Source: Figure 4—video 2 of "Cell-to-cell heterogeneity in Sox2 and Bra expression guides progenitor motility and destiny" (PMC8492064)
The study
The authors raise or lower two transcription factors, Sox2 (linked to neural fate) and Bra (linked to mesoderm fate), in the progenitor zone (PZ) at the posterior tip of quail embryos. PZ cells supply the neural tube and the presomitic mesoderm. They then track the cells live.

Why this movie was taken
It is the knockdown part of the tracking experiments. Embryos were electroporated at about stage HH4–6 with fluorescein-coupled morpholinos against Bra, Sox2 or a control sequence (human β-globin), plus empty pCIG as carrier. Three embryos are shown in ventral view, posterior region, 10x. By the caption: Bra morpholino left, control middle, Sox2 morpholino right. The panels are unlabelled, so this order is unconfirmed and could be wrong. Green marks electroporated cells, not Sox2 or Bra levels. Bright field is called blue but looks grey here. The PZ is the fixed reference point. The caption mentions yellow tracks; none are evident in the first and last frames. Imaging was every 6 min; the movie's duration and scale are not given.

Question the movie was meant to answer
Does lowering Bra or Sox2 change how much, or in which direction, PZ cells move compared with control?

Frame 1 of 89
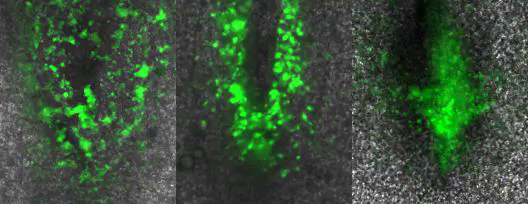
The progenitor zone (PZ) at the tail end of the quail embryo feeds two tissues as the axis lengthens: cells that stay in the epithelium and join the midline become neural tube, while cells that ingress and spread to either side become presomitic mesoderm. In earlier work Sox2 is tied to the neural route and Bra to the mesodermal one. The experiment asks whether morpholino loss of either factor changes how far, or which way, cells move relative to the PZ. Fluorescein marks cells that received morpholino; it does not report Sox2 or Bra levels.

All three embryos already hold labelled cells in and around the PZ, but in different places. In the presumed control, they form two columns flanking an almost unlabelled midline and meet in the PZ, probably presomitic mesoderm still connected to its source. In the presumed Bra-morpholino embryo they are scattered through the PZ and widely on both sides. In the presumed Sox2-morpholino embryo they are packed into the PZ and a continuous axial band, with few to the sides.

That midline bias would fit neural retention, which is not the simple expectation for Sox2 loss. Panel order, electroporation site or embryo stage could explain it, and a single frame cannot show movement.

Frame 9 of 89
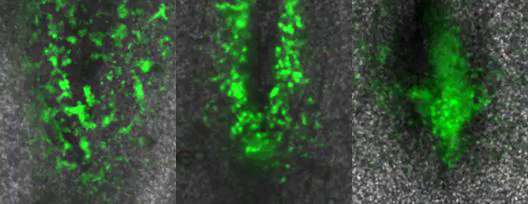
In the presumed control, axis elongation already carries the mesoderm columns away from the PZ. Over about 18 min, labelled cells in both columns shift headward while the labelled PZ cells stay almost in place, so their distance from the PZ grows by about a tenth. In bird embryos the regressing streak lays down tissue in its wake (PMC8260230), and with the PZ held fixed that appears as headward movement of the tissue left behind. Within the columns, cells trade neighbours and one bright cluster loosens, while the midline stays almost unlabelled. That mixing would fit the loose, motile mesenchyme known for presomitic mesoderm.

In the presumed Bra-morpholino embryo, the central PZ clump hardly changes, whereas cells to the sides regroup and also end slightly farther headward of the PZ. In the presumed Sox2-morpholino embryo, the PZ mass and axial band persist, with no clear sideways exodus. Its tail-end tip looks a little shorter, possibly from tissue remodelling or a focus change. These differences are too small to assign to either factor.

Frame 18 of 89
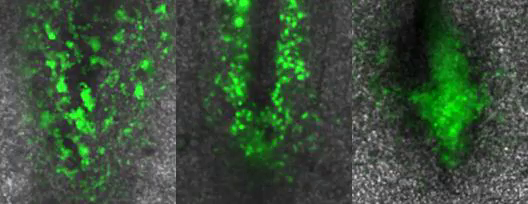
The labelled cells keep rearranging within their own territories over these 18 min, and no embryo yet shows a clear stream leaving the PZ.

The presumed control changes most in its tissue organisation. Both columns move another 5–8% farther headward of the PZ, continuing the elongation. The dense PZ patch breaks up into separate cells with gaps between them, and a compact cluster in one column spreads sideways while the midline stays nearly empty. This supports loose mesenchymal mixing, perhaps with cells leaving the PZ for presomitic mesoderm, though focus drift could also thin the patch.

In the presumed Bra-morpholino embryo, the central cells stay near the PZ but do change shape as a group: a thin strand thickens, and a branched cluster pulls in its side arm and becomes more compact. Cohesion among neighbours would explain this, but so would cells moving into focus.

The presumed Sox2-morpholino cells keep their axial band and PZ mass, and the tip shows no further shortening, which weakens the idea of progressive remodelling there. Single-cell motion inside this dense mass cannot be resolved.

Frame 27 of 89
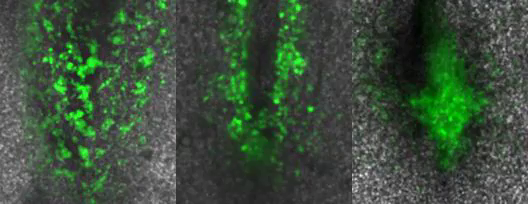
The midline groups of the presumed Bra-morpholino embryo change their outlines over these 18 min but stay close to the PZ. The compact cluster first stretches along the head–tail axis, then narrows and separates into smaller groups, while the clump behind it also splits. Just ahead of them, a separate group roughly doubles in brightness within the last 6 min and joins nearby cells. Cells could be forming and breaking contacts, so lasting cohesion is less certain, but so abrupt a change suggests that some simply entered the focal plane. Cells on both flanks continue to draw slowly headward of the PZ.

In the presumed control, the columns again gain a little distance from the PZ and persist beside the empty midline, while the PZ patch becomes sparser and dimmer. Cells leaving for the presomitic mesoderm would explain this, but the blurring also fits focus loss, and no stream of cells can be followed out.

The presumed Sox2-morpholino embryo keeps its PZ mass and axial band, so no net exit is evident, though mixing inside could be hidden.

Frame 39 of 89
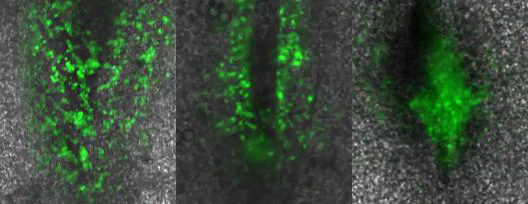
In the presumed control, the PZ and the paired columns become more clearly separated over these 24 min. Labelled cells bridging the front of the PZ thin out, the unlabelled midline reaches farther tailward, and the left column loosens sideways. Axis elongation, with mesoderm cells settling beside the lengthening midline, would produce this; the columns gain only about 2–6% in distance from the PZ here, and I cannot follow individual cells out. The PZ label persists as a rounded, blurred patch, so the earlier sparseness was probably partly focus change rather than emptying.

In the presumed Bra-morpholino embryo, the midline clump draws out into a head–tail chain, then thins to a faint strand in the last 6 min, while the oblique cluster behind it becomes more compact. This could be local neighbour exchange, but the late, abrupt fading could also be cells leaving focus.

The presumed Sox2-morpholino embryo keeps its PZ mass and lateral arms, but the arms no longer sit as they did: one edges headward while the other edges tailward. Its axial band fades slightly toward the head, without visible sideways exit.

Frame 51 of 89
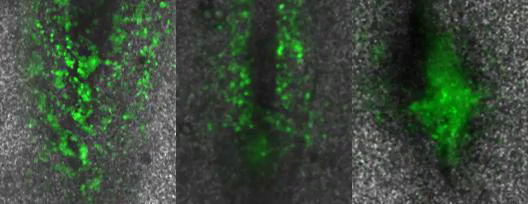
In the presumed control, elongation keeps drawing the mesoderm away from the PZ. Over these 24 min, both columns gain a further 8–10% in distance from the PZ, although the unlabelled midline shows no clear tailward advance. The columns become more open, and the narrow file of cells along the midline near the PZ broadens sideways. Late on, cells form an oblique band from the front of the PZ toward the outer mesoderm. This would fit cells entering presomitic mesoderm and dispersing there, but I cannot trace individuals. The PZ patch and the columns both dim, so its fading need not mean fewer cells.

In the presumed Bra-morpholino embryo, the midline strand thickens, breaks into beads, then thickens again. This reversal makes focus the likely reason for its earlier fading, and probably for some of the apparent neighbour exchange. The group ahead of it keeps its place at the rear of the axial tissue and its thin sideways link, suggesting stable local contacts.

The presumed Sox2-morpholino embryo retains its PZ mass, arms and axial band, with no visible net dispersal.

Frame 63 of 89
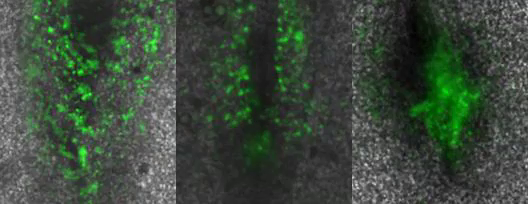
The presumed Bra-morpholino embryo now shows separation between neighbouring labelled groups. Over these 24 min, the thin link from the midline group to the cells at its side thins and, in the last 6 min or so, opens into a gap still present at the end, so the contact there was not lasting. Unlabelled tissue also widens between this group and the cluster behind it. Cells losing contact as unlabelled axial tissue extends between them would explain both, although a depth change could hide a thin bridge. Most midline cells still remain close to the PZ.

In the presumed control, both columns travel another 6–8% farther from the PZ, so elongation continues. The oblique band at the front of the PZ breaks into scattered cells on the mesoderm side, while the rounded PZ patch persists. This fits loose mesenchymal dispersal, but not a traceable stream from the PZ.

The presumed Sox2-morpholino embryo keeps its axial band and PZ mass; the band's head end fades and recovers, so neither exit nor narrowing is established. Its lateral arms are becoming more offset along the axis, one farther headward and one farther tailward.

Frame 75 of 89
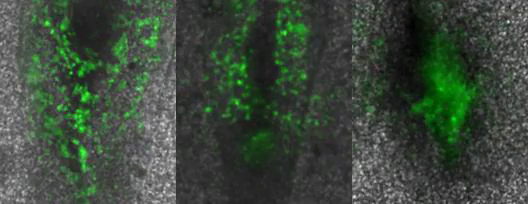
The labelled cells of the presumed Bra-morpholino embryo become organised around the axial tissue over these 24 min. On one flank, scattered cells line up into oblique files along the edge of the dark axial region, whose rear margin becomes more rounded and reaches farther tailward, mostly in the first half. The files are already forming early and persist, so this is more than flicker. Cells packing against, or being drawn along, a lengthening axial tissue would explain it, though folding or depth could contribute. The labelled group at the axial tip draws in sideways, and the gap behind it widens, which supports the separation noted earlier. Midline cells near the PZ keep a narrow chain; their brief dimming and return is probably focus.

In the presumed control, both columns persist, still rearrange and lie wider apart near the PZ, while a clearer unlabelled gap separates them from the rounded PZ patch. The columns and the patch shift headward together this time, so little further elongation shows. I see no stream crossing the gap, so continuing supply from the PZ is not demonstrated.

The presumed Sox2-morpholino embryo keeps its PZ mass and axial band; the blurring of its internal clusters hides any mixing.

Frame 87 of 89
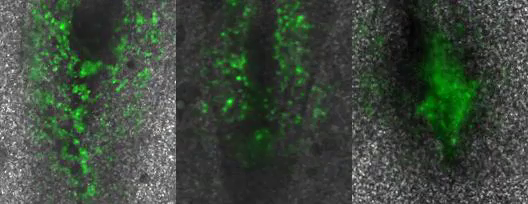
The labelled cells at the axial tip of the presumed Bra-morpholino embryo fill in as one smooth-edged block against the rounded rear margin of the axial tissue. It looks solid within the first 6–12 min of these 24 min and then holds, broadening slightly along the margin rather than shrinking, so it may reflect local cohesion, perhaps cells joining an axial epithelium; so quick a start could also be a change of depth. The flanking files loosen into broader, scattered groups, so the alignment I described was transient, and a sheet-like patch on the opposite flank shrinks and fades. The midline chain still reaches back from the tip into the PZ.

In the presumed control, both columns become sparser, fitting continued mesenchymal spreading, though general dimming contributes. The PZ patch fades except for a brighter spot at its front, and small cells now dot the gap ahead. They could be leaving the PZ, but none can be traced.

The presumed Sox2-morpholino embryo still keeps its mass, now visibly tilted, with one lateral arm well headward of the other. Turning of the whole embryo or uneven elongation could do this. With one embryo per condition and uncertain panel order, these patterns alone cannot establish either factor's effect on motility.

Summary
The PZ feeds the neural tube through cells that stay epithelial and the presomitic mesoderm through cells that ingress and spread sideways. Each image is held for three frames, so at 6 min per image the movie spans about 2.9 h.

In the presumed control, paired mesoderm-side columns initially join a dense PZ patch. Column cells move steadily headward relative to the PZ, and cells followed in each column end about one and a half times as far from it. Most of this happens in the first 2.1 h (frame 63). The patch thins by 0.6 h (frame 18), and an emptier region separates it from the columns from about 1.3 h (frame 39). The columns loosen and lie wider apart near the PZ. PZ and column label both fall to about a third, so dimming does not show that the PZ empties.

In the presumed Bra-morpholino embryo, cells near the midline rearrange locally and keep a chain from the axial tip into the PZ, while flank cells move headward of it. After about 2.1 h, cells at the tip draw together and form a smooth block against the rounded axial tissue.

In the presumed Sox2-morpholino embryo, a dense PZ mass and axial band persist, slowly tilting, with no evident sideways exit.

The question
The movie answers only partly. Headward displacement from the PZ is clear in the presumed control and on the flanks of the presumed Bra-morpholino embryo; the presumed Sox2-morpholino embryo keeps most label in the PZ and axis and shows no comparable paired movement. However, many of these differences already exist in frame 1. Tissue elongation carries cells passively, and no cell can be followed out of the PZ, so active motility is not measured. If Sox2 restrains exit and Bra promotes it, retention in the presumed Sox2-morpholino embryo is unexpected and would better suit Bra loss. In the companion overexpression movie, as captioned, the Bra embryo has paired columns and an empty midline like this middle embryo, the Sox2 embryo keeps its label in the PZ like this right one, and the control is scattered like this left one. That resemblance hints that the order here may be control, Sox2, Bra, but electroporation site or depth could also explain it. One embryo per condition cannot settle a factor's effect.

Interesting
1. Control mesoderm-side cells mix and spread, yet the midline stays almost unlabelled (frames 1–87). A tissue boundary, perhaps basement membrane, may block entry, or the midline lineage was never electroporated. The pattern is clear; its cause is uncertain. Test with laminin staining and targeted midline labelling.

2. In the presumed Bra-morpholino embryo, loose cells become a smooth block at the axial tip (frames 63–87), as the axial margin rounds and advances tailward. They could be joining an axial epithelium, or simply being compressed or folded. Moderate confidence in the regrouping, low in fate. Test with confocal sections stained for N-cadherin, Sox2 and notochord markers, against control-morpholino embryos.

3. A gap opens between the control columns and their PZ patch (from frame 39, clearest by frame 75), with a few small cells in it late on. Elongation may carry the labelled mesoderm away faster than labelled PZ cells replace it, or connecting cells may lie deeper. Low confidence in the cause. Test with photoconversion of PZ cells and three-dimensional tracking, correcting for label dilution.

